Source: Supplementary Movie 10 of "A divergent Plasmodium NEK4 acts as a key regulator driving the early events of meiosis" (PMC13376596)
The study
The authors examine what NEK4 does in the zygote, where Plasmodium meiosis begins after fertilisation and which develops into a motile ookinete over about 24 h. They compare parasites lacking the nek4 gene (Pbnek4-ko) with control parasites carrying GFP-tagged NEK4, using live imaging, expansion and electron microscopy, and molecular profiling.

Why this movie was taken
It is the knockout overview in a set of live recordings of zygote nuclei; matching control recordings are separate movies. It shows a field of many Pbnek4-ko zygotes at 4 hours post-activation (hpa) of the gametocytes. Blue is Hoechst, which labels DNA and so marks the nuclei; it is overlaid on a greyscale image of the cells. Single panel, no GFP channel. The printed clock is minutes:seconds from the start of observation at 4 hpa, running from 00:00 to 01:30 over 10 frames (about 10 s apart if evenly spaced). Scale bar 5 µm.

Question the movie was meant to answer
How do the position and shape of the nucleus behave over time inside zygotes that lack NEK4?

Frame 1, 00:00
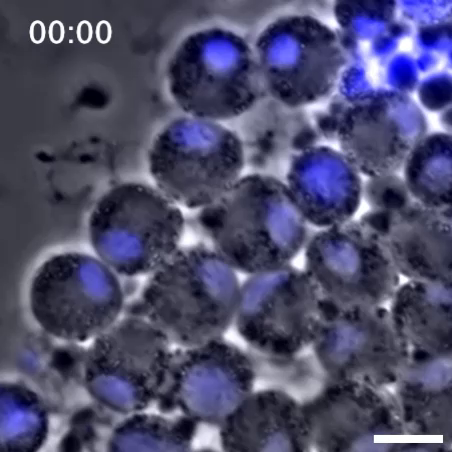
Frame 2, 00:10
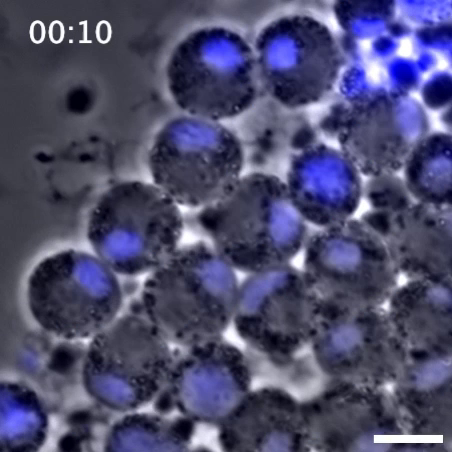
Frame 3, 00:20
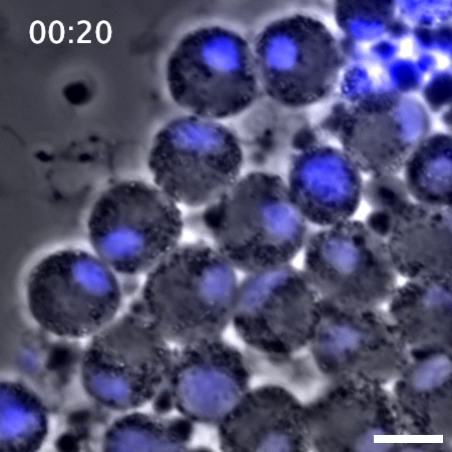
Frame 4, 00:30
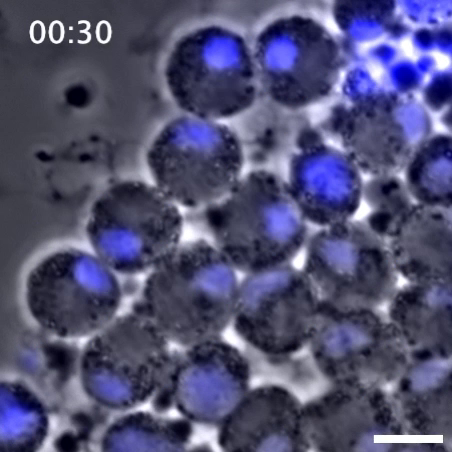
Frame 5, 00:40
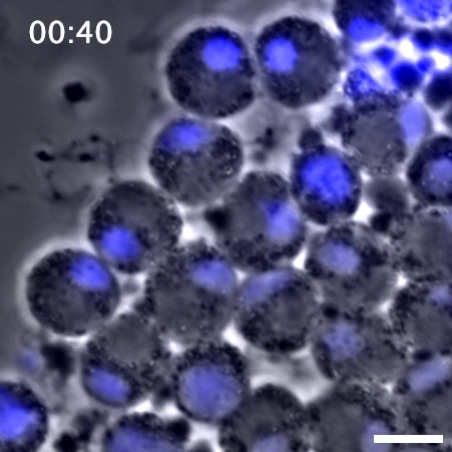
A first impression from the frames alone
A nucleus without NEK4 creeps persistently in one direction along its cell edge, with its long axis turning to match. Seen: the nucleus begins near the bottom of the cell as a shallowly tilted oval and ends on the lower-left side as a steep oval, always flush with the edge. Earlier notes put this at about 1 µm or 40°, mostly one way, while the granule pattern turned much less until the last step. Inference: sliding along the cortex is favoured over whole-cell rolling. If so, either the kinase is not needed for all directed nuclear displacement, or a slower, separate process (cortical attachment, actomyosin, residual microtubules) moves nuclei in the knockout. The study's description of knockout nuclei as static makes this exception worth a second look.

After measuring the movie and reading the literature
One knockout nucleus slides along its cell edge
In 1 of 7 measured malaria zygotes lacking the NEK4 kinase, the nucleus moved about 1 µm around the cell edge in 90 seconds without the rest of the visible cell contents turning with it, which fits the minority of moving knockout nuclei that the paper already counts.

What cannot be settled comes first. This movie has one plane, 90 seconds and no surface label, so the force moving the nucleus and its long-term direction are untested. The first reader's granule argument also failed: granule tracking summed to -38°, close to the nuclear angle, yet gave +24° and +6° over longer intervals and misread a known rotation.

The movement itself is real in this cell, 1 of 7 knockout zygotes measured. The nucleus starts near the bottom as a tilted oval and ends on the lower left as a steep one. About 0.8 of its 1.9 µm raw travel is drift of the whole cell. In the cell's own frame it moved 1.1 µm, or 43° (33° by averaged ends), with eight of nine steps one way. Its long axis turned 41°, half of that in the last step.

The smooth granule-free dome opposite the nucleus gives a better test. It shifted by -1° while the nucleus travelled 43°, and by no more than 10° for any centre choice tried. Imposed turns of 20° and 43° were read back as 16-20° and 40-46°. The gap ahead of the nucleus closed from 76° to 23° and the one behind opened from 74° to 106°. A rigid turn in the image plane is therefore unlikely; sliding is favoured at 80%. Oblique rolling, or a dome held by the neighbouring cell, remains possible.

Persistence is only suggestive: p = 0.0045 becomes about 0.03 over seven cells, and the cell was picked by eye. Similar directed travel occurred in 2 of 7 knockout cells and 1 of 10 controls. Drift alone is not enough in the one comparison available, a cell drifting as far whose nucleus stayed within 0.14 µm.

The paper already removes most of the surprise. Its text says a few knockout zygotes had moving nuclei, and Fig. 3b plots roughly 17-19% against 63-68% in controls. 'Static' is the movie caption's word. Supplementary Fig. 6c still labels perinuclear microtubules in a knockout zygote at 2 hours, so residual microtubules are one candidate. Fig. 4 has no motion data. In the parts read, the paper gives no path or rotation test for knockout nuclei.

Searches found only this paper and its preprint on nuclear movement in Plasmodium zygotes. What is added is one track and one landmark test. A separate NEK4-independent mechanism is unsupported (about 7%).

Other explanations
1) Rigid whole-cell turn about the viewing axis: predicts dome turning about 33-43°; seen -1 to 2°, with a working positive control. About 5%. For it: summed granule lag -38°, but that tracker read an imposed 20° as 38° and 26° and conflicts over longer intervals. 2) Oblique rolling, or turning with the dome held in place by contact with the neighbour above: not excludable in one plane; about 15%. 3) Passive push or shear in a drifting, crowded cell (a force source, compatible with sliding): about 25-30%; another knockout cell drifting 0.82 µm moved its nucleus only 0.14 µm and 1° in the cell frame (1 comparison). 4) Chance directed run of a jiggling nucleus: p 0.0045 raw, about 0.03 corrected, selected by eye; persistence is therefore only suggestive. 5) Unfertilised female: cannot be read in this cell; about 7% moving at 0 hpa in Fig. 2c.

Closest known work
Nearest opened: PMC13376596 (source, in passages and Figs 2-4): same phenomenon class, moving nuclei in a few knockout zygotes. PMC12776498 (its preprint, opened in passages): same sentence. What is left as new: only a per-cell track and a landmark test for sliding in 1 knockout cell. PMC12822446 (opened by keyword): ookinete volume EM, no matching passage. Not opened, openings only: PMC4831013 (fission yeast horsetail, microtubule-dragged, other organism), PMC7255598 (RAB11A zygote polarity), PMC6851706 (Plasmodium myosins).

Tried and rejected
Granule registration as rolling test: inconsistent over longer intervals, imperfect on imposed rotation, null r 0.2-0.42 and once 0.66. Track at (407,119), 3.1 µm: most likely a tracker jump, the nucleus stays at the edge by eye. Raw travel without drift correction: overstates by about 70%. Path length as knockout/control contrast: overlaps (0.76-2.30 versus 1.30-2.77 µm) and includes fit noise, so it does not by itself show knockouts as still.

